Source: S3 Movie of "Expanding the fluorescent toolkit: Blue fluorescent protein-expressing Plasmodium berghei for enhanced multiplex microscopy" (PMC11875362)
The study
The authors make two lines of the rodent malaria parasite Plasmodium berghei that express a blue fluorescent protein (eBFP2 or mTagBFP2) in the cytosol, and compare them with an established mCherry-expressing line through the mosquito, liver and blood stages.

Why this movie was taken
It belongs to a set of three, one per line, testing sporozoite motility; this one is the mCherry control line. Sporozoites were dissected from mosquito salivary glands 18 days after the infecting blood meal, activated in medium with 10% serum, spun onto a glass-bottom plate, incubated 10 min at 37°C and filmed live by wide-field fluorescence microscopy. Single panel, shown in greyscale; the bright signal is taken to be cytosolic mCherry, driven by the Hsp70 promoter, so it marks the parasite itself. No host cells are described in this assay. 30 frames; frame interval and total duration are not stated. The white scale bar is unlabelled (10 µm in the related figure, not confirmed for the movie).

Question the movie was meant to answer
Do sporozoites of the control line move on glass, and if so, along what path and how fast?

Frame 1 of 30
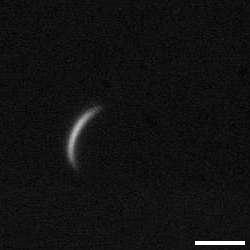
A single *Plasmodium berghei* sporozoite, the stage a mosquito injects into skin, lies bent into a smooth crescent. Cytosolic mCherry fills the cell body, so the signal outlines the parasite without showing its motor or adhesins. It runs about 14 µm along the arc if the bar is 10 µm, and the fainter ends fit a tapering cell holding less cytosol, although a tip lifted out of focus would look similar.

From other work, sporozoites glide without cilia or a crawling front. Adhesins of the TRAP family, secreted at the apical end, grip the substrate outside and couple to short actin filaments inside. Myosin A, anchored to the inner membrane complex beneath the plasma membrane, drives these filaments rearward, pushing the cell forward. Subpellicular microtubules help hold the curved shape, which is why gliding on flat glass usually follows a circle. In skin, this motility carries the parasite to blood vessels.

Serum, whose albumin is a known trigger of adhesin secretion, and warming should have activated this cell. The assay asks whether the control line glides, and how. The intact curved shape fits a gliding-competent sporozoite, but one frame cannot show movement, firm attachment or which end is apical.

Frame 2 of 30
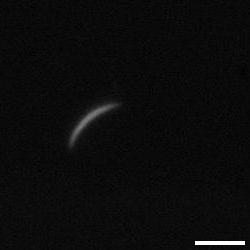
The sporozoite has started to show gliding: it advances along its own arc, turning clockwise as displayed. Both ends shift by about 4 µm (if the bar is 10 µm), the rear now lies about a third of the way along the outline the body just left, and the cell turns by about 25° while keeping its length and flattening slightly. This settles the polarity left open earlier: the end now pointing into empty glass leads and, from other work, should be the apical end.

A cell drifting in the medium would be unlikely to follow its own outline so closely. More probably, adhesins are holding the glass while myosin A drives actin rearward, with the stiff, curved body setting the turn. A single step cannot rule out back-and-forth patch gliding around an adhesion, and speed stays unknown without the frame interval. The mCherry signal and the background drop by much the same proportion, so a change of display or exposure is likelier than loss of cytosol.

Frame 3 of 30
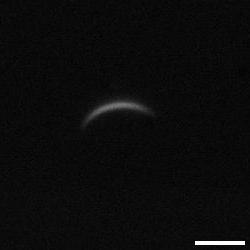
The sporozoite keeps gliding forward in the same clockwise sense. The former leading end now marks roughly the middle of the cell, while the rear follows along the body's old track. The cell turns by about another 30°. This second step makes back-and-forth patch gliding less likely and favours a continuous circular path, though the circle is far from closed.

Front and rear both advance about 6 µm (if the bar is 10 µm), so the whole cell covers half as much ground again as in the previous step, and probably moved faster if frames are evenly spaced. From other work, gliding depends on adhesions that form and release under the cell, so pace can vary as they turn over. The well-lit body keeps its length and bends more. Both tips fade out more gradually, as movement during exposure would make them do, so they are no sign that a gripped rear is stretching the cell.

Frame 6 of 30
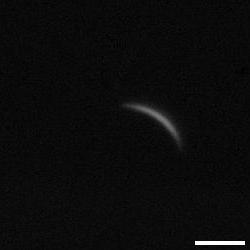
The sporozoite keeps gliding clockwise, but its pace falls and recovers: the cell advances almost 4 µm (if the bar is 10 µm), then less than 2 µm, then again almost 4 µm. Front and rear travel nearly equal distances each time. The body flattens as it slows and bends again as it picks up.

Probably adhesions released slowly in the middle step and held the cell back, although a dip in myosin A's output would look the same. In traction-force work, force is highest at the rear and its drops come just before speed peaks, as if a grip had ruptured (PMC12884444). A similar release could explain the recovery here, but cytosolic mCherry does not show grips, and the well-lit body does not lengthen as a held rear would make it do.

Over three steps the cell progresses about 9 µm, so the rear has passed the former mid-body. With roughly 100° turned since the start and no reversal, patch gliding is unlikely. The circle remains open, and speed still needs the frame interval.

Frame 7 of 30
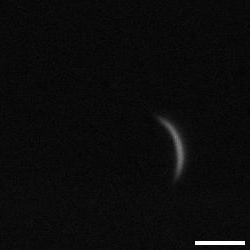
The sporozoite makes its largest advance so far, with front and rear moving together. Each end gains about 7 µm (if the bar is 10 µm), so the rear passes the former mid-body and the middle lies where the front was. The body keeps its length and bends more.

Probably adhesions along the cell were letting go about as fast as new ones formed, so little grip held myosin A's push back. Release of a grip that had slowed the cell before could have started this surge, but a release and a re-grip could also have occurred unseen between frames.

The body turns by nearly 40°, about what this travel should produce on an arc of 10–11 µm radius, similar to the cell's own bend. This supports the idea that the stiff curved body sets the path. Roughly 140° has now been turned in one direction, so circular gliding is the best reading, although the loop is not closed.

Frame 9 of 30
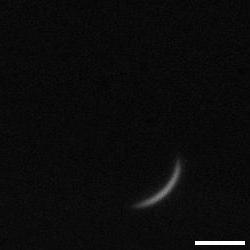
The sporozoite slows and then speeds up again, and is now past half a turn of its circle. It advances about 4 µm and then nearly 6 µm (if the bar is 10 µm), with front and rear covering much the same ground each time. After the large step before, this means that pace still rises and falls; probably adhesions turn over unevenly beneath the cell, or myosin A's output varies. The body flattens in the slow step and bends in the fast one, without measurable stretch.

The cell turns about 25° and then 35°, giving a path radius near 10 µm at both speeds, again close to its own curvature. With roughly 200° covered in one sense and no reversal, back-and-forth patch gliding can be set aside, and persistent circular gliding now rests on the path itself, though the loop is still open. From other work, obstacles in skin deflect sporozoites out of such circles; open glass offers none.

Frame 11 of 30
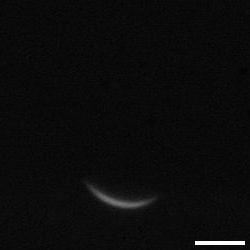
The sporozoite keeps circling clockwise at an uneven pace: a slow step is followed by a surge. In the slow step the cell advances just under 4 µm (if the bar is 10 µm) and the body flattens. It then covers about 6 µm and bends again, with front and rear advancing almost equally.

Release of an adhesion that had slowed the cell would explain the surge, and a rise in myosin A's output would look the same. The dim tips reach further apart after the surge, which could suggest a front pulling ahead, but the well-lit body keeps its length. Movement during exposure, which smears both ends, is the likelier reason.

Despite the speed change, the path radius stays near 10 µm, and the middle of the cell now lies where its front was one frame before. Adhesion turnover thus probably varies the pace, while the curved body sets the route. About 260° has been turned without reversal; the loop remains open.

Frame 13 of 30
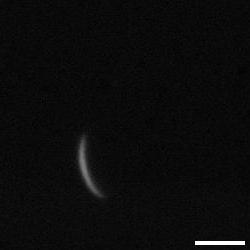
The sporozoite continues round its circle and speeds up again, advancing a little over 4 µm and then nearly 6 µm (if the bar is 10 µm). Front and rear stay within half a micrometre of each other in both steps, and the well-lit body shortens by less than 0.5 µm, so the cell behaves as one unit and no held tail is seen to snap forward.

Probably adhesions turn over along the cell as a whole, faster in the second step. This time the faster step brings no deeper bend, so bending is not a fixed part of each surge.

The turns of about 25° and 35° keep the path radius at 9–10 µm at both speeds, slightly tighter than the cell's own arc. Body curvature thus guides the route without setting it exactly. About 320° has been turned without reversal, so the cell has nearly completed a full rotation, though return to its starting place is not yet shown.

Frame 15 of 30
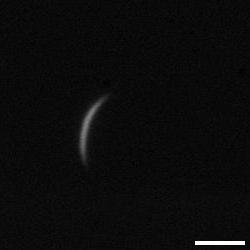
The sporozoite glides on clockwise, first slowly and then faster, as its body straightens more than at any time so far. It advances about 3.6 µm (if the bar is 10 µm) while its arc opens to roughly twice its earlier radius, then about 5 µm as it bends again. Front and rear cover equal distances, and the well-lit body keeps its length, so the straightening does not come from a gripped rear being stretched. Uneven grip along the body could flatten it, or the cell may have rolled or tilted on the glass.

The cell turns only about 35° over the two steps, giving a path radius of 13–15 µm. The route is thus less constant than I suggested earlier, and it widens as the body flattens, which fits curvature guiding it.

The cell has now made almost exactly one full rotation without reversal. It has not returned exactly to its start: the middle lies about 2.5 µm from its first position, with the rear to the side of the original outline, so the circle has shifted a little, unless the stage drifted.

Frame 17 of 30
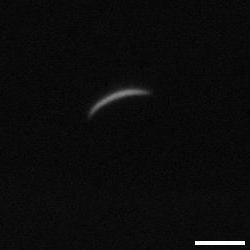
The sporozoite keeps gliding clockwise at a fair pace and then slows: it advances about 5 µm and then just under 4 µm (if the bar is 10 µm), and the rear now lies past the former mid-body. Front and rear move together, and the well-lit body does not shorten as it would if a stretched tail had recoiled. The tips look less drawn out in the slower step, as less movement blur would make them.

Probably adhesions release more slowly again in the second step, or myosin A's push dips.

The cell turns about 30° and then just over 20°, bringing the path radius back to about 10 µm. The body bends more at first, then flattens, yet the path does not widen. This weakens my earlier link between flattening and a wider route: momentary shape does not set each step exactly, and where the cell grips probably also matters.

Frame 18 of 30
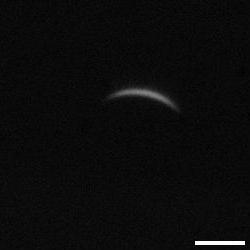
The sporozoite surges again after its slow step, with front and rear both gaining about 6 µm (if the bar is 10 µm). Slow steps have now been followed by surges several times, which fits adhesions that hold the cell back and then let go, though the sequence is too short to show a regular rhythm. Release of a rear grip is a reasonable cause: in traction-force work, force is highest at the rear and its drops precede speed peaks (PMC12884444). Here the release itself is not visible, and the body neither stretches nor bends more as it surges. Only the faint tips extend at both ends, as movement blur would make them.

The rear and middle still lie on the line the body just occupied, and the cell turns about 30° on a radius near 11 µm. The surge therefore changes speed but not course. Rotation is now well past one full turn, without reversal.

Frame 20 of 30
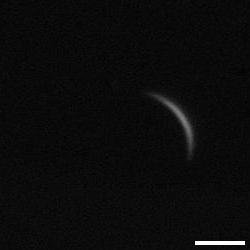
The sporozoite goes through another slow-then-surge cycle as it keeps circling clockwise. It advances about 3.5 µm (if the bar is 10 µm) with a flatter body, then about 5.5 µm with a clearly deeper bend. Probably a grip slowed the first step and then let go; a rise in myosin A's output would look the same.

The surging cell looks longer and dimmer, as if drawn out. But both tips fade out equally, while the well-lit part between them keeps its length, so movement during exposure explains the change better than stretch between a held rear and a slipping front. The deeper bend remains along the sharp middle of the body, where blurred tips do not matter. Grip may therefore press the body into its curve when it moves fast and let it flatten when slow, or the cell may tilt or roll slightly on the glass.

It turns nearly 20° and then about 30°, both near an 11 µm path radius, so pace again varies more than route.

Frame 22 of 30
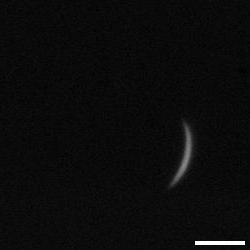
The sporozoite stays fairly fast for one more step and then slows while still gliding clockwise. It advances about 5 µm and then just over 3 µm (if the bar is 10 µm), front and rear together. Adhesions that release slowly could cause the pause, but a brief drop in motor output would look the same.

The faint tips draw in and the cell brightens slightly as the pace falls, which fits less movement blur. The well-lit body keeps its length, so no stretched tail is seen to catch up. The body is flatter than in the surge before, again without any stretch to explain it.

The rear follows the body's former line, and turns of nearly 30° and then about 15° keep the path radius near 10–11 µm. The cell has now rotated about one and a half turns without reversal.

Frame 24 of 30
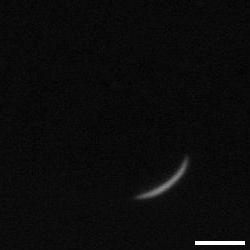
The sporozoite speeds up briefly and then slows again as it keeps gliding clockwise. It advances about 4.5 µm (if the bar is 10 µm) and then slightly less than 3 µm; front and rear move together and the cell's length barely changes. A rear grip stretching the body is therefore not needed to explain this change of pace. More probably, adhesion turnover along much of the cell, or myosin A's output, rises and falls, though a brief grip and release between frames could be missed.

The body still bends slightly in the faster step and flattens in the slower one. Because this happens without lengthening, it favours uneven grip or slight tilting on the glass over elastic stretch.

Turns of about 25° and then 15° keep the path radius near 10–11 µm at both speeds. Rotation reaches about 1.6 turns without reversal, but recent steps are shorter than most of those in the first turn.

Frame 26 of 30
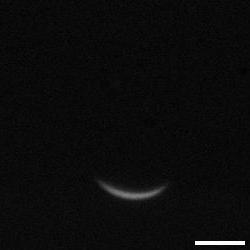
The sporozoite stays slow for one more step and then picks up again as it glides clockwise. It gains about 3 µm (if the bar is 10 µm), then about 4.5–5 µm with front and rear advancing together, and the body bends more without measurable lengthening.

The recent slowing was therefore a temporary lull, not a lasting loss of motor power or activation. Probably slow-releasing adhesions along the cell let go. A short rise in myosin A's output would look the same.

The deeper bend again comes with the faster step, which continues to argue against simple stretching. Turns of about 15° and then 25° keep the path radius near 10–11 µm, and the middle of the cell now lies close to where its front was. Rotation nears 1.7 turns without reversal.

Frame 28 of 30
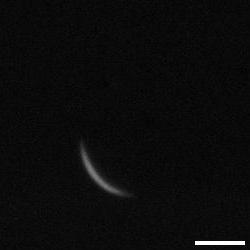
The sporozoite glides on clockwise with a small rise in pace, advancing about 3.6 µm and then 4.7 µm (if the bar is 10 µm). Front and rear move almost together, and the body flattens slightly, then bends again.

After the faster step the rear tapers into a faint, drawn-out tip. A held tail might look like that, but the front fades out more gradually too and the well-lit body keeps its length, so movement during exposure or a tip out of focus is at least as likely. A new grip toward the rear thus remains a possibility, not something the cell shows. As before, the link that holds is between faster gliding and a deeper bend, which uneven grip along the body could produce.

The rear moves past the former mid-body along the old track, and turns of about 20° and nearly 25° keep the path radius near 10–11 µm. Rotation is about 1.8 turns without reversal.

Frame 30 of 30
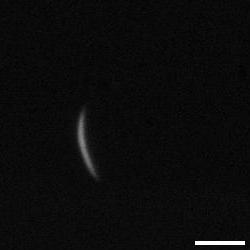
The sporozoite glides on more slowly and straightens as it does so. It gains about 4 µm and then just under 3 µm (if the bar is 10 µm), front and rear together; probably adhesions release slowly, or myosin A's output dips. The faint, drawn-out tail shrinks as the pace falls while the well-lit body keeps its length, which fits less movement blur and gives no sure sign of a rear grip letting go.

Turns of just over 20° and then about 10° bring rotation to about 1.9 turns without reversal. In the last step the path widens to roughly 16 µm as the body flattens, much as it did at nearly the same part of the circle one turn earlier. A local feature of the glass could cause that, but two passes may agree by chance.

So this control sporozoite glides persistently clockwise, mostly on a radius of 10–11 µm, averaging 4–4.5 µm per frame, and none of its recent steps reaches 5 µm as many earlier ones did. Absolute speed needs the frame interval, and one cell cannot show what fraction of the line glides.

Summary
The sporozoite glides on glass without cilia or a crawling front. From other work, TRAP-family adhesins grip the substrate and connect through short actin filaments to myosin A, which pushes the cell forward; the stiff, curved body steers it into a circle. Cytosolic mCherry shows the body, so molecular events here are inferred.

The cell moved from frame 1–2 onward, always with the same end leading, presumably the apical one. Front and rear travelled together throughout, and the well-lit body kept its length to within about 3%, so no stretch and recoil could be resolved. Pace varied from less than 2 µm (frames 4–5) to about 7 µm per frame (frames 6–7, if the bar is 10 µm). Slow steps were often followed by surges, most clearly in frames 7–14, probably as adhesions formed and released unevenly, but without a proven rhythm. A lull around frames 23–25 was temporary, and the last step was slow again. One rotation was complete by about frame 15 and 1.9 by frame 30. The elapsed time is unknown.

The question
The movie answers partly. This control sporozoite clearly moves: frames 1–3 show it advancing along its own arc, and frames 1–15 and 15–30 show a full turn and nearly another, without reversal. It is therefore circular gliding, the predominant pattern in normal salivary gland sporozoites (PMC12583564), not drift or patch gliding. It runs clockwise as displayed. The path radius is mostly 10–11 µm if the bar is 10 µm, widening around frames 13–15 and 29–30. The track does not close exactly: the cell at frame 15 lies about 2.5 µm from its place at frame 1, through a shifting path or stage drift.

Speed is answered only as 4–4.5 µm per frame, or roughly 125 µm in total; µm/s needs the frame interval. In other work sporozoites average 1–2 µm/s on glass (PMC12884444). One selected cell cannot give the line's gliding fraction or compare it with the blue lines.

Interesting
1. The sporozoite circles clockwise, whereas in other work most move counterclockwise on a flat support (PMC12884444). The main sporozoites in the two sibling movies of the blue lines also circle clockwise throughout, so a mirrored or opposite-side view shared by the set is likelier than three rare reverse-handed cells. Film an asymmetric landmark and score many cells per line.

2. Faster steps usually end with a more bent body (frames 3, 7, 9, 20) and slow ones with a flatter body (frames 5, 14, 30). The apparent lengthening in surges is confined to the faint tips and is probably movement blur, but the bend is also present along the sharp middle of the cell. Grip that presses the body into its curve, or tilting and rolling on the glass, might explain it. I am fairly sure of the correlation, not of its cause. Use short exposures, reflection interference imaging of contacts, and low-dose actin drugs.

3. No step after frame 20 reaches 5 µm, although nine earlier ones do. Adhesin supply, energy or light damage could limit gliding, or pace may simply fluctuate: the two turns average 4.6 and 4.1 µm per frame, a difference within the scatter of one cell. mCherry brightness stays constant after frame 1, so bleaching is not evident. Vary light dose and track many cells for longer.

